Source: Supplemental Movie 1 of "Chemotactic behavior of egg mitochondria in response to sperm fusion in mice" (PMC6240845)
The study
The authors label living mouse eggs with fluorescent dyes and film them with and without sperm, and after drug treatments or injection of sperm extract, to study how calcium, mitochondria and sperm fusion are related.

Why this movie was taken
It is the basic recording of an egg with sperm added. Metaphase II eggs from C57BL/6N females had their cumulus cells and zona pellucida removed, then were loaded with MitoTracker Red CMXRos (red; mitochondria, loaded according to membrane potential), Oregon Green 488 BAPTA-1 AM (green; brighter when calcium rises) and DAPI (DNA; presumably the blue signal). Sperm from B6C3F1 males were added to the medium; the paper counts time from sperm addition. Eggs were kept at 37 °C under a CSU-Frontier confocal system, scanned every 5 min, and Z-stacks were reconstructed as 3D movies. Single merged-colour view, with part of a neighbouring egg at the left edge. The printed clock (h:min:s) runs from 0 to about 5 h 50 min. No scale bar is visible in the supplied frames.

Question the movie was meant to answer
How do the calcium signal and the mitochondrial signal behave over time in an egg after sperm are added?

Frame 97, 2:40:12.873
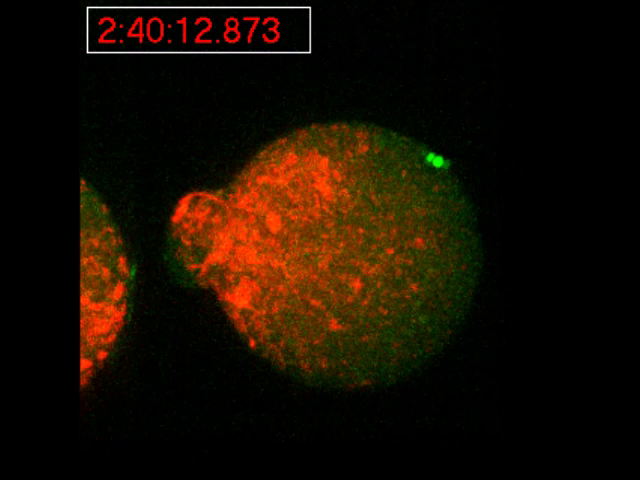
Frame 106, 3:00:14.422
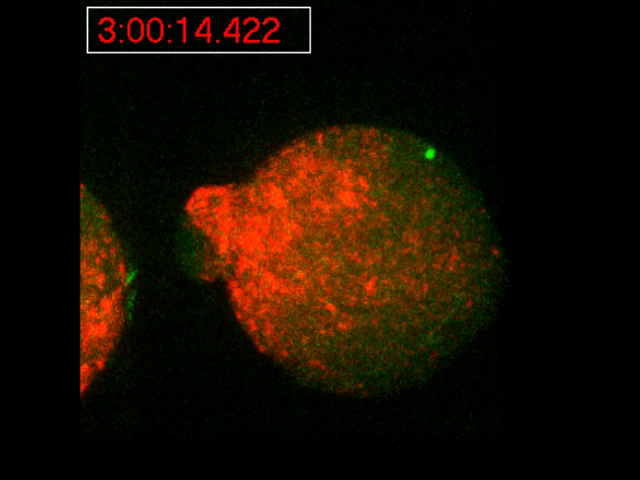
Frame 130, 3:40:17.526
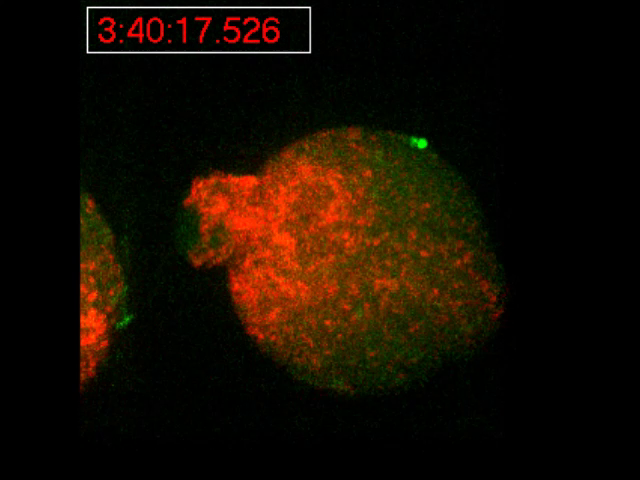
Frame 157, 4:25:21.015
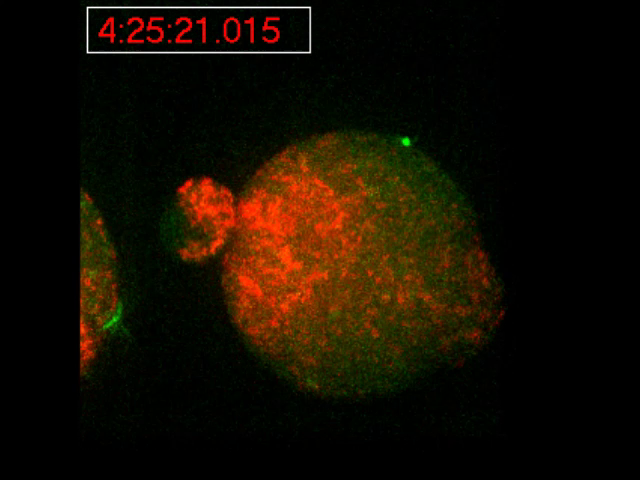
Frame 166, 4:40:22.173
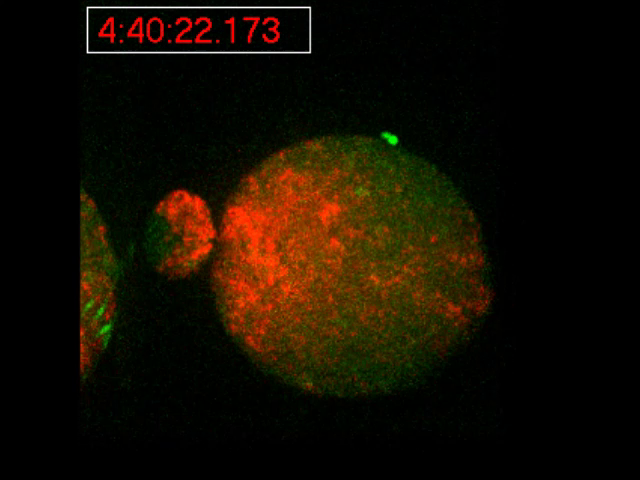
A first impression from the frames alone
Detected calcium rises stop abruptly after about an hour, while the polar body is still half-formed. Seen: strong whole-egg rises at 1:20, 1:45 and 2:20, which is 3 of the 13 scans from 1:20 to 2:20, then none in about 41 scans from 2:25 to 5:50 (2:55 is missing). If each scan were an independent sample and the egg still spent a similar fraction of time at high calcium, zero in 41 would be very unlikely: about 2 in 100,000, or under 1 in 1,000 if the possibly long first transient is left out. So the earlier note that later spikes may simply fall between scans is too cautious: the time spent at high calcium probably really fell. Established: sperm-induced oscillations usually last hours and end near pronucleus formation. Inference: this egg may have stopped early or switched to rarer or briefer spikes, through buffering by the BAPTA-based dye, store depletion, mitochondrial dye or light load, or limited PLCζ. Regular sampling could also lock out of phase with a regular rhythm, so independence is an assumption.

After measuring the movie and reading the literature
Egg's calcium flashes go undetected after 2:20
In one fertilized mouse egg, three whole-cell calcium flashes were caught between 1:20 and 2:20 and no large one in the next 41 snapshots, so calcium activity probably fell, but one snapshot every 5 minutes cannot show whether it ended abruptly at 2:20 or hours later, as is normal.

When a sperm fuses with a mouse egg, the egg answers with calcium spikes for some hours. This egg was sampled once every five minutes, and what happens between scans, how long each spike lasts, and whether the dye or the stores could still respond late on were not tested and cannot be tested here.

What is seen is sound, in one egg. Large rises of about 110%, 113% and 65-71% occur in 3 of 13 scans from 1:20 to 2:20, across the whole egg, while the neighbouring egg in the same scans does not change. In the 41 later scans nothing exceeds about 11%. The tail is not wholly flat: at 3:30 the egg brightens by 10-13% in every patch, with no change in the neighbour, and a smaller bump occurs at 5:40. These may be flanks of full spikes or small residual rises.

The reader's conclusion that time at high calcium fell is probably right; 'abruptly', and odds of 2 in 100,000, are not supported. Those odds take the early rate as known. Comparing the two periods gives p = 0.012, or 0.048 without the first hit, in a window that ends on a hit. A sibling egg on the same schedule stays silent for 34 scans and then rises fully again (Fig. 3B), so long silence alone does not prove an end.

Published trains in 37 mouse eggs last 183 min with 14-min intervals. Sampled on this schedule they leave the late period empty in 40% of cases for half-minute spikes, 18-19% for one minute, 4-5% for two. But the evidence must be taken together, and this counts against an ordinary train: two further early hits and late silence occur jointly in only 1-2% of 183-min trains, against 10-53% of 60-min trains. I therefore infer a fall, and leave a shortened and an ordinary train about equally likely, since the published spread makes one-hour trains rare.

The source paper already plots this trace (Fig. 2A). It says rises continued until 140 min and, elsewhere, that rises were often missed and oscillation was predicted beyond 300 min. The counts lean against the second statement; that is all that is new. No cause (dye buffering, store depletion, MitoTracker or light damage, little PLCζ) is tested. Filming such eggs every 10 s at several dye loads, with a calcium challenge at the end, would decide it.

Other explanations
(1) Abrupt end within about 30 min of 2:20, about 20%, counted inside the 45% for a short train. For: joint likelihood above; third rise smaller. Against: 2:20 may be a spike flank; small egg-specific bumps at 3:30 and 5:40; the published spread of train length; 1 egg only. The reader's 2 in 100,000 and under 1 in 1,000 (reproduced: 2.1e-5, 5.7e-4) treat an estimated rate as known and are not supported as odds. (2) Unchanged rhythm missed to the end, including lock to the scan schedule, about 10%: a rhythm that never stops gives no late hit in 21%, 5%, 1.5% or 0.4% for spikes of 0.5-2 min; near-regular rhythms of 8-15 min give 6-25% at 0.5 min but 0.05-6% at 1 min. (3) Loss of dye response, bleaching or focus, about 5%: baseline green is held and small bumps remain, but no late calcium challenge was made. (4) BAPTA buffering, store depletion, MitoTracker or light damage, low PLCζ as causes: untested and not separable here.

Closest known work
PMC6240845 (opened) is nearest: same egg, same three rises and silent tail, plotted and described. What is left as new is only the sampling test, which leans against its prediction of oscillation beyond 300 min. PMC10754276 (opened): 37 fertilized mouse eggs, 17 spikes over 183 +/- 30 min, interval 14.0 min; finite trains, faster sampling, dextran dye. PMC10741559 (opened, review): response of 3-4 h; oscillations slow or stop without calcium influx. PMC10779150 (opened): same dye, zona-free eggs, every 10 s, wild-type interval 260 s; the passages read do not test the end of the train. PMC8601230 (opened): persistence at 110-120 min, no difference between superovulated and natural eggs. PMC6423007 and PMC5891639 were search hits only, not opened.

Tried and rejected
My first draft gave 70% to an ordinary train; the joint test of early hits and late silence went against that and I lowered it. Repeated frames, missing scan, first-frame display, saturation and lamp drift (neighbouring egg in the same scans) do not explain the rises or their absence. The same kind of measurement finds the mmc4 and mmc6 rises and none in mmc5. mmc4 cannot date an end either: at its own rate 27 silent scans have a 21-46% chance. Polar-body segmentation returned no values, so it is no control. The 1:15 comparison in a check used the 1:20 rise as reference and was discarded. A 10-min alternation in green of 2-3% is within noise. The neighbouring egg shows no rise, but whether it was fertilized is unknown. Simulations assume spike width and near-regular rhythm; neither was measured in this egg.

